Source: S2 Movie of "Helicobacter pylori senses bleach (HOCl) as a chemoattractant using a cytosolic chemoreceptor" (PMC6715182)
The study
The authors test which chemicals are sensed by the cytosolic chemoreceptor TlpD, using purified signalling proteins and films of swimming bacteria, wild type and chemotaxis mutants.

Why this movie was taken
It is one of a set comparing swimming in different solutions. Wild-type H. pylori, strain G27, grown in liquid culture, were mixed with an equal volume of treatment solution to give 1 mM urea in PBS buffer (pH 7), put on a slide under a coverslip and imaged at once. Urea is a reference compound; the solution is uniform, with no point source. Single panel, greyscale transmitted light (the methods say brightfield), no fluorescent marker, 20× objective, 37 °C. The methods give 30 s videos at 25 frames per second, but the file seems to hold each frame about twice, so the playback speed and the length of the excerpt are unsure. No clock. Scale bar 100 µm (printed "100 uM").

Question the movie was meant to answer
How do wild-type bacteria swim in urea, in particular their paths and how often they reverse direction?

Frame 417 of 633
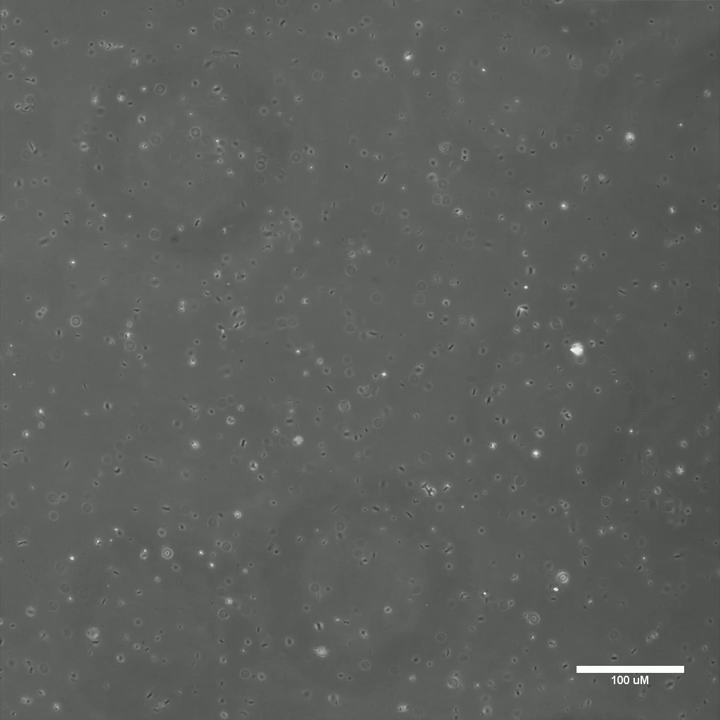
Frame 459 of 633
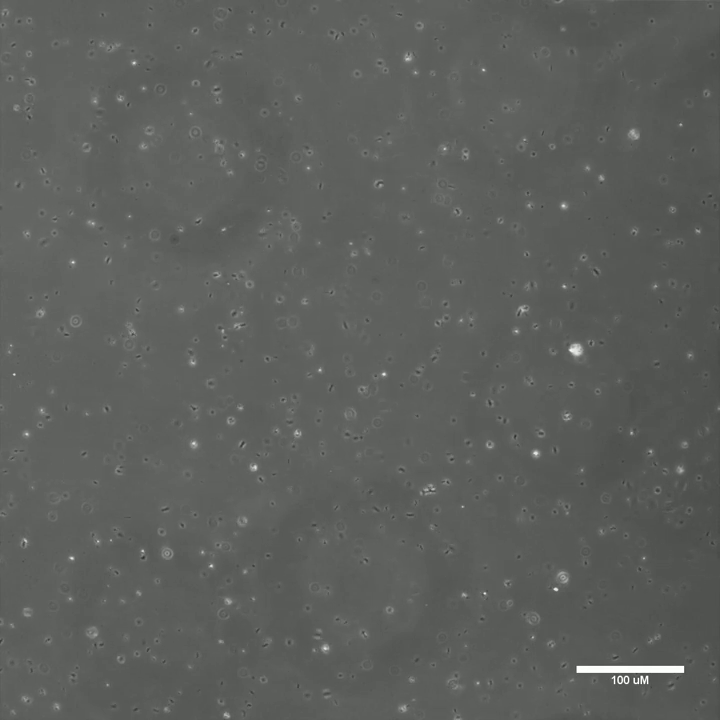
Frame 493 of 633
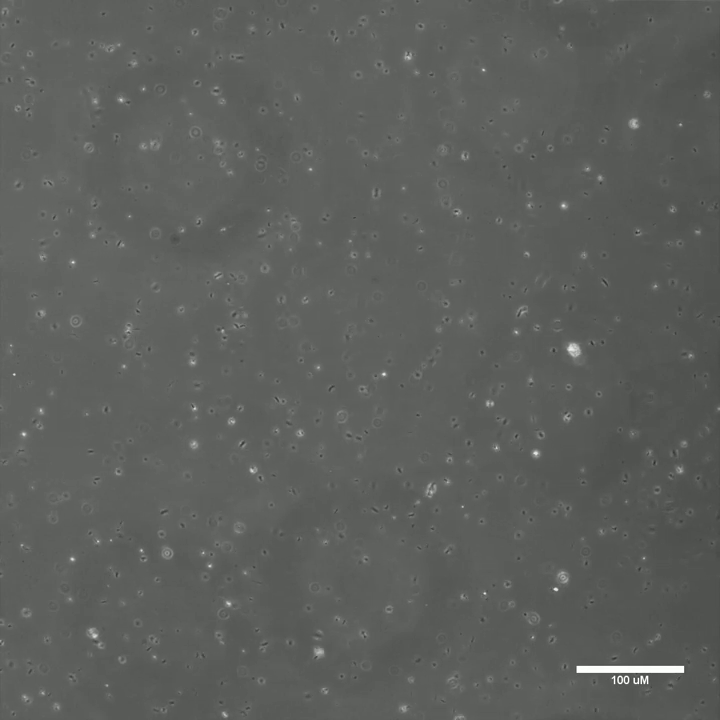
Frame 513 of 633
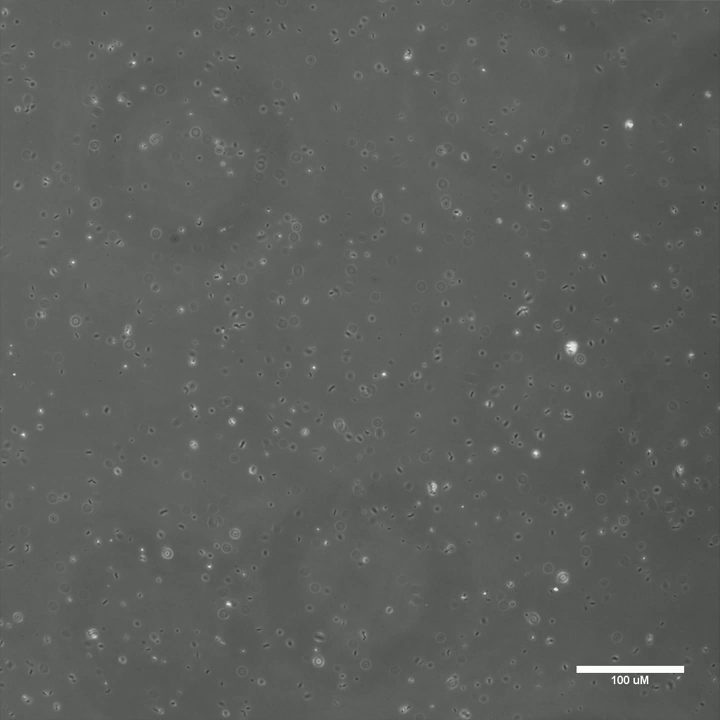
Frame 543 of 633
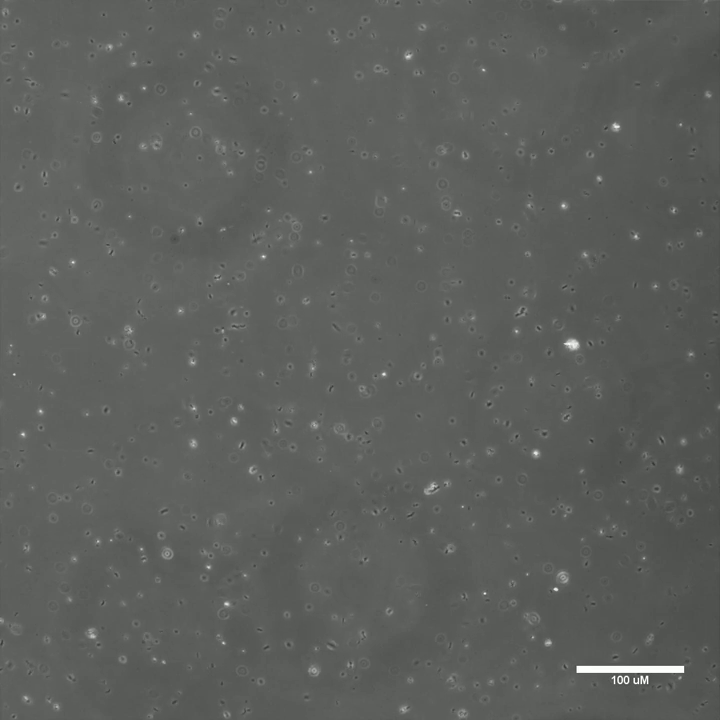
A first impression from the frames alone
A body stationary for most of the film comes into tighter focus, starts to move, speeds up and glides tens of µm. Frames: this body keeps nearly the same place from frame 1 to about 434. Its image tightens by about 452. It creeps by about 506, then glides up and right, roughly 18 µm over 524-560 and faster still around 578-596. By 633 it has gone about 60 µm and lies beside the former runner. Nearby fixed bright bodies keep their places and focus, so this is not a stage or focus shift. Inference: this looks like a transition from attached or stalled to self-propelled, with a depth change before travel. If so, some non-moving bodies counted as non-motile are motile but held. Capture by a passing swimmer, or a local current, could look the same.

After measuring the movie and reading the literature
A held bacterium breaks loose and travels off
In a film of stomach bacteria in dilute urea, one out-of-focus body that had sat against a neighbour for two thirds of the clip stepped about 7 µm away, paused, and then travelled about 60 µm at an ordinary swimming speed, most simply (but not proven) a stuck live bacterium coming free.

H. pylori swims by rotating a polar bundle of flagella, so a live cell caught on a neighbour or on glass can look dead until it comes free. The first reader thought one striped body in the urea film did this. Three things that would prove it are missing: a non-motile control, sight of flagella, and a clear view of where a visiting rod went.

What is seen, in one body: for 217 kept frames (file frames 1-433) it stays within a few pixels against a small dark neighbour, jiggling as a passive object would. Between 433 and 457 it steps 6-7 µm away and the dark body is left behind. A thin line seems to join them for a while, but in so compressed a film I give it only even odds of being real. After a pause of about 15 kept frames the body leaves from 489, covering about 60 µm almost in a straight run, while neighbours show no common drift. Its speed lies within the range of 203 movers in the film, about 26 µm/s at the stated 25 fps.

The image texture, steady while held, starts to flicker at the step. A rolling cell would do this, but so would a change of height, and some slow bodies flicker as much. Nothing shows a working motor before release.

A rod reaches the pair 14 kept frames before the step. Of two such visits, one was followed by release. It may have knocked the body loose, or towed it, or merely passed.

Starting from rest is not peculiar to this body: of 13 candidates drawn in one check, 7 were clear by eye, 3 in this film, 2 in wild type in buffer and 2 in the cheA mutant in buffer. None was clear of 2 drawn in the tlpD film, and the HOCl candidates were not checked. So such starts can occur without urea and without CheA; what causes them is untested.

The paper's swim-assay text, Fig 5, S7 Fig and S2 Table do not mention or plot this. Its tracking drops bodies that hardly move, so they are not counted as non-motile. The nearest known work is H. pylori rotating while stuck in acid mucin; what remains is one filmed release in buffer.

Verdict: observation confirmed; held-then-swimming likely (0.62), not shown. 'Depth change before travel' is only partly right, as focus and position changed together in the first step. An ordinary event for swimming bacteria.

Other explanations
(a) A visitor knocks the pair loose (compatible with the best explanation), about 0.3. For: a dark rod arrives from lower left at 391-405 and reaches the junction, 14 kept frames before the step. Against: of two comparable visits before release (frames 15-27 and 395-403) only 1 was followed by it; a third disturbance at 453 came after the step had begun. Chance of such closeness roughly 0.2 (inference).
(b) The visitor stays and tows a passive body, 0.2. For: its exit after 411 is not seen; the body shows no active motion before; texture changes after the visit. Against: no rod is visible beside it through the glide; travel starts 41 kept frames after contact; no slowing by load is evident.
(c) Local current or stage/focus shift, 0.03. Against: median neighbour drift about 0.
(d) Two bodies swapped, 0.04. Against: continuous frames and emptied origin.
(e) Sister cells parting, 0.08. For: close partner and line. Against: nothing about division can be resolved.
(f) For the line only: codec residue, about 0.5. It is a few pixels wide, nearly unchanged over 457-467, fades by 469, and similar streaks occur elsewhere.

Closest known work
Nearest: PMC10673263 (opened): H. pylori stuck in acid mucin gel by body or flagella rotate without travelling. Same: held H. pylori with working motor. Differs: gel and acid; release not found in the passages read. Left as new: one filmed release in plain buffer, and only as a single example.
PMC5155295 (opened): P. aeruginosa near glass alternates swimming with pauses; stuck cells filtered out. Other species.
PMC13393416 (opened): G27 cells bind one another through AlpA/AlpB; flagella not needed, motility may limit aggregation. Bulk assay; single-cell escape not found in the passages read.
PMC7834020 (opened): tethered-cell assays are difficult in H. pylori. No release in passages read.
PMC10058440 (opened): review, repeats that stuck cells' flagella rotate.
Abstract only: PMC5491521 (reversible tethers), PMC7326100 (jammed E. coli escape by reversing), PMC13188907 (P. aeruginosa confined pauses and escape).

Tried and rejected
Bulk drift and focus shift. Codec refresh as cause. Tracker swap. Brightening at 385 dropped as biology, since it coincides with a refresh. 'Texture proves a turning motor' dropped: values overlap with some slow bodies. Release rates between solutions not compared: candidates include swaps and drift. Automatic scale bar failed; first texture run gave no output.

